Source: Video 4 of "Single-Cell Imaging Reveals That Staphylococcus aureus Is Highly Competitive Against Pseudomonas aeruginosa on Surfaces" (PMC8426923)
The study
The authors use single-cell time-lapse microscopy and automated image analysis to follow Pseudomonas aeruginosa PAO1 growing as microcolonies on agarose, alone or mixed with one of three Staphylococcus aureus strains (Cowan I, 6850, JE2).

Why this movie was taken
It is the representative example of PAO1 mixed 1:1 with S. aureus JE2, a USA300 community-acquired MRSA strain. Cells sit on a TSB + 1% agarose pad at 37°C. The frames supplied are single-panel grey phase contrast (60x oil objective). PAO1 carries constitutive GFP and S. aureus is untagged, but no fluorescence is visible in these frames; in general, P. aeruginosa cells are rods and S. aureus cells are cocci. Images were taken every 10 min for six hours; this file has 35 frames and no printed clock. The scale bar length is not stated.

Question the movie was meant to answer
How do microcolonies of the two species grow near each other on a surface, and what happens if they come into contact?

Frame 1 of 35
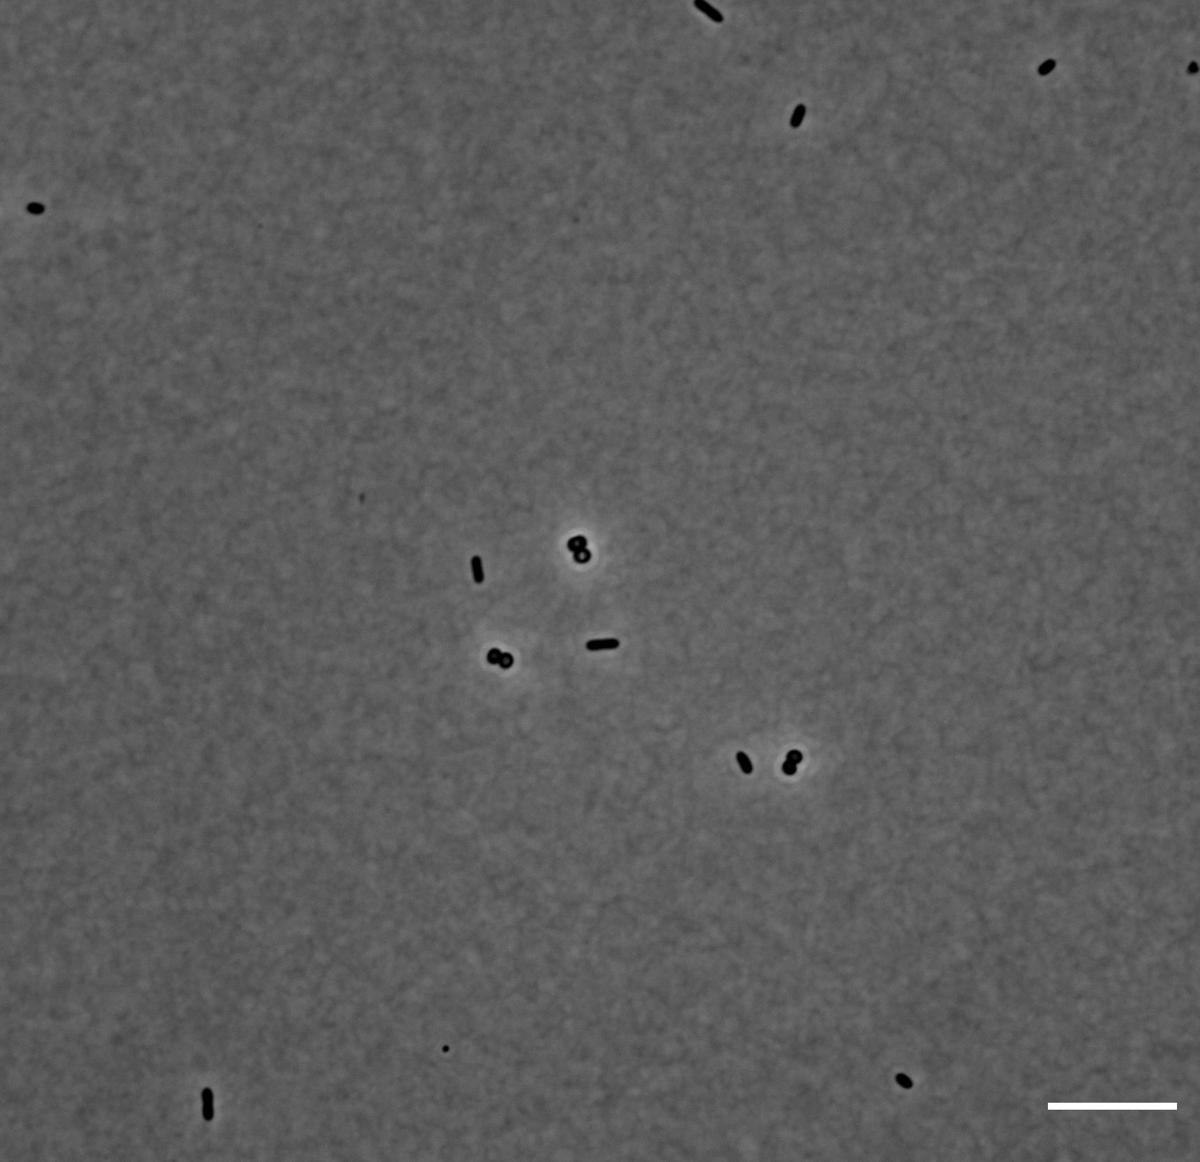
Two opportunistic pathogens that can share infected wounds and airways are about to grow side by side on nutrient agarose. Pseudomonas aeruginosa lengthens along its side walls and divides across the middle, so its daughters lie end to end and then buckle into flat colonies. It can also pull itself over surfaces with type IV pili. Staphylococcus aureus is non-motile and divides in successive perpendicular planes, and its daughters stay attached in clumps. In other co-cultures, P. aeruginosa secretes respiratory inhibitors such as HQNO and pyocyanin, along with the staphylolytic protease LasA, and these slow or kill S. aureus. The movie asks whether such antagonism matters at microcolony scale, or whether growth and physical contact dominate.

At this moment both species are founders, too sparse to have built colonies. About ten single rods are scattered over the pad, and their differing lengths probably reflect different cell-cycle stages. Three small clusters of cocci, mostly pairs, sit near the centre, each probably the product of recent divisions. Their strong phase halos fit thick, round cells. Three rods lie within a few cell lengths of these clusters but touch none, so secreted molecules could already diffuse between them, while contact must await growth or movement.

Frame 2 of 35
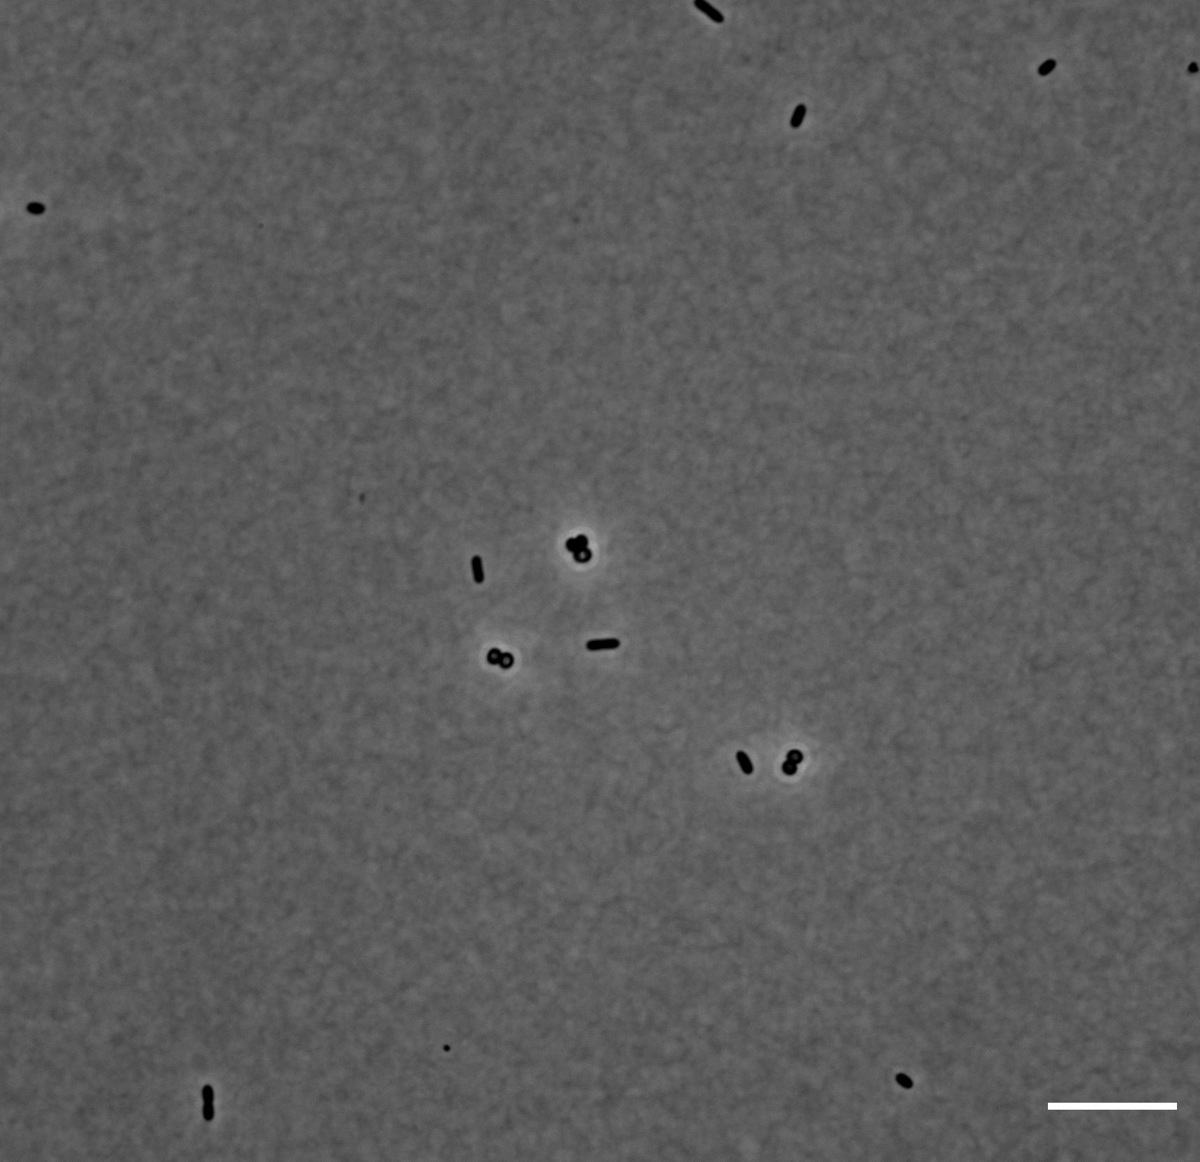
One staphylococcus has split within the last ten minutes. In the uppermost cluster, the broader coccus of the pair now shows two lobes, making a compact trio. The new split lies side by side, roughly across the axis joining the original pair, which fits S. aureus turning its division plane each generation. The oblong coccus had probably already built its septum. In other work, staphylococcal daughters part within milliseconds, when the wall ring holding them together cracks, so a ten-minute interval would show only before and after. Its sister has not divided, so even attached cells are out of step.

Among P. aeruginosa, one distant rod has a deeper waist at mid-cell, as expected if its FtsZ-guided division machinery is pulling the envelope inward and building new poles. Most other rods have barely lengthened, probably because they are still adapting to fresh medium. None has moved noticeably, so there is no sign of twitching yet, and the species remain apart.

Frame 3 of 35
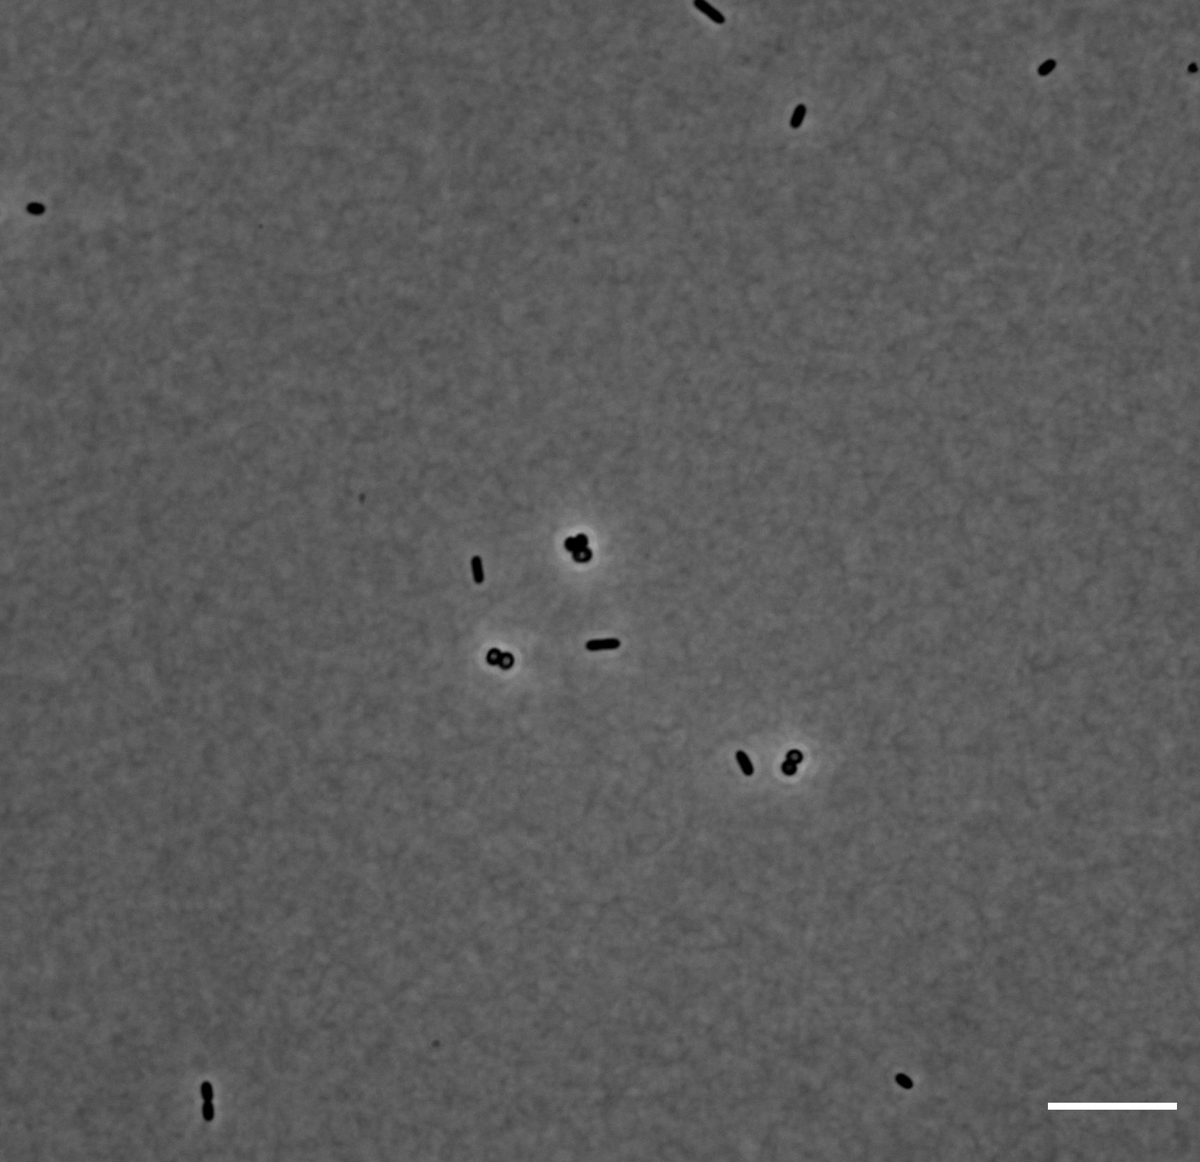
Little changes over these ten minutes, and both species still look as if they are in lag, probably rebuilding ribosomes and metabolism after transfer to fresh, warm medium. The P. aeruginosa rods near the cocci lengthen only slightly at most, far less than expected of cells doubling every half hour or so. The clearest progress is in the distant dividing rod, whose two halves now meet at a narrow neck. Its septum is probably almost complete, and the halves remain in line because nothing has yet pushed them apart. A division begun before plating can finish even while new growth is slow.

In the S. aureus trio, the undivided sister looks slightly broader, a hint that it is approaching its own division, though no split shows yet. The other two clusters remain pairs. No rod has crawled toward a coccus, and a delay shared by both species, including rods far from any coccus, gives no reason to suspect antagonism.

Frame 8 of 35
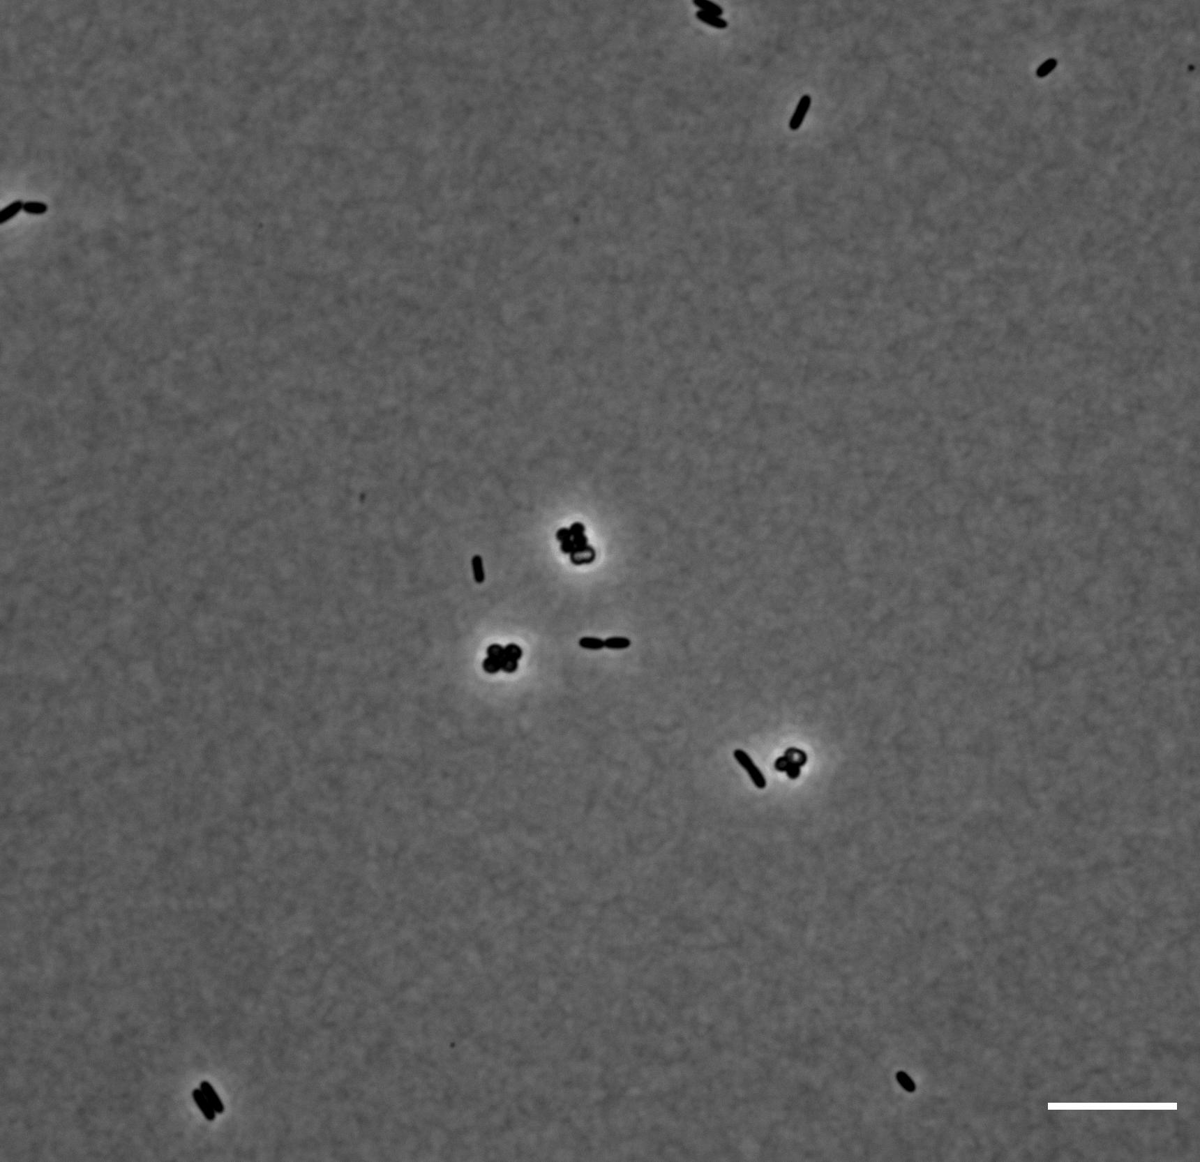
Both species have left lag, but individual cells are doing so at very different times. In S. aureus, one pair became a tetrad when both cells split within the same ten minutes, across the axis joining them, which again fits perpendicular division planes. The lower-right pair is now a trio with one enlarged, undivided coccus. In the uppermost cluster, the two recent daughters have become four while their sister has only grown oblong, so the broadening I read as approaching division has not yet produced a split.

The distant P. aeruginosa daughters folded side by side early on, and the rod at the upper edge later did the same. Probably elongation pushed the joined ends past each other once the septum gave way. The rod between the clusters has grown about 1.5-fold and is deeply constricted. Another near cocci has roughly doubled in length, narrowing the gap without touching. A third, beside the upper cocci, has not lengthened at all in 70 minutes, whereas even the slowest rods far from any coccus are about a fifth longer. Because its neighbours near the same cocci grow fastest, damage or dormancy explains it better than inhibition by S. aureus.

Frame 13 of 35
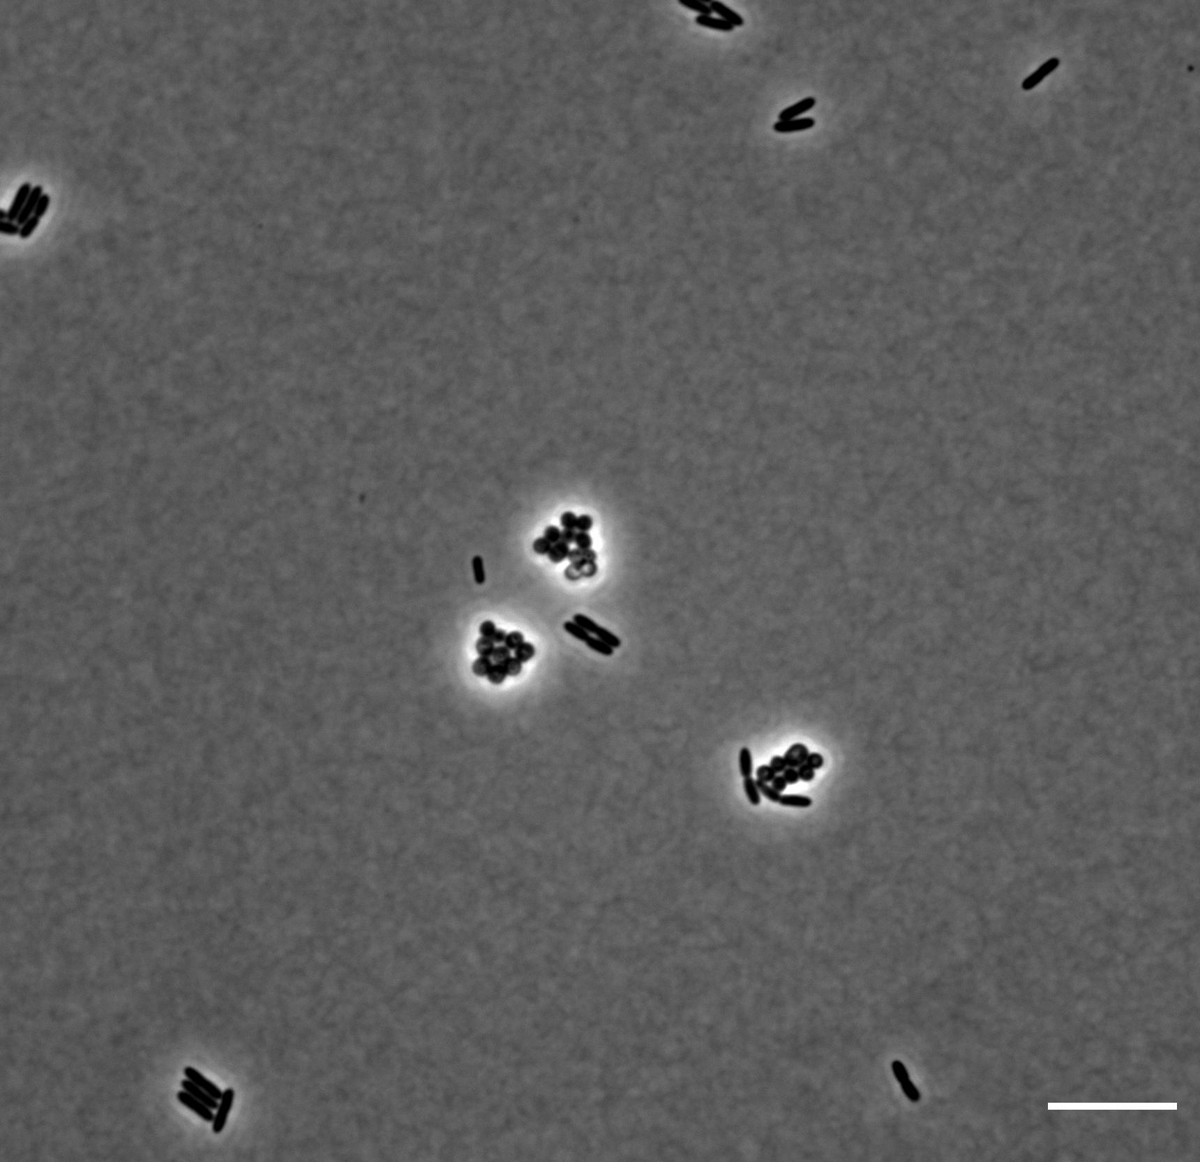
The two species are now touching, and both keep growing. Beside the lower-right staphylococci, a P. aeruginosa rod swung against the cocci within one ten-minute step as it divided. Buckling of the daughters probably did this, perhaps helped by capillary pull from liquid around the thick cocci or by pili; the sampling cannot say. Its daughters then lengthened along the clump's edge and divided or nearly divided again, wrapping two sides without entering.

The contacted cocci went from three to about ten, comparable with the untouched tetrad, which reached about twelve. So contact brings no visible lysis or arrest yet. In the upper cluster, the late sister finally split, and its paler descendants seem to have divided again, suggesting cells out of focus rather than dying.

The slow distant rods have now roughly doubled in length since the start, so the small rod beside the upper cocci is the only founder that has not grown. The rods between the clusters grow well, so damage or dormancy remains likelier than inhibition by S. aureus.

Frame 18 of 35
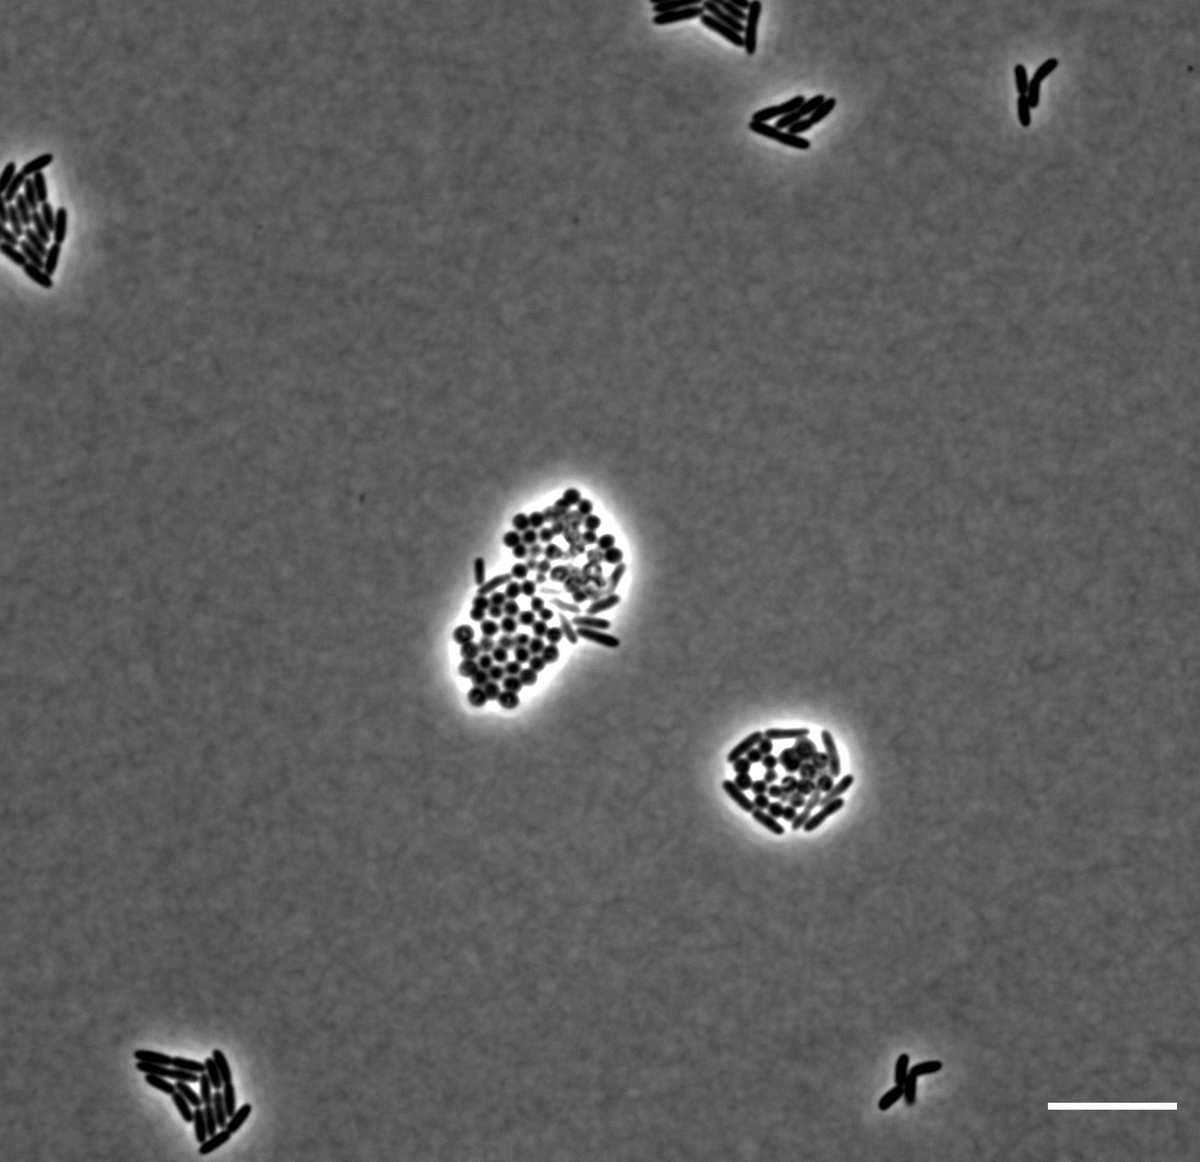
P. aeruginosa is now enclosing S. aureus while both multiply. Around the lower-right cocci, the rods grew from four to about nine or ten and spread along the edge into a nearly complete ring. Most lie lengthwise against the clump, probably because growth pushes them end to end while liquid around the thick cocci holds them close. Pili may help: in other co-cultures, P. aeruginosa surrounds S. aureus by twitching, but ten-minute steps cannot separate these causes.

The upper two staphylococcal clumps expanded until they merged, trapping the dividing rods between them. One rod passed through the seam to its far side; others line the outer edge. Some look pale, probably lifted out of focus. Paling also spread through the upper cocci, then partly reversed as the clump grew, favouring height or focus over lysis.

Roughly two- to threefold more cocci in each clump argues against strong killing so far. The small rod remains stalled beside them, while distant rods keep multiplying.

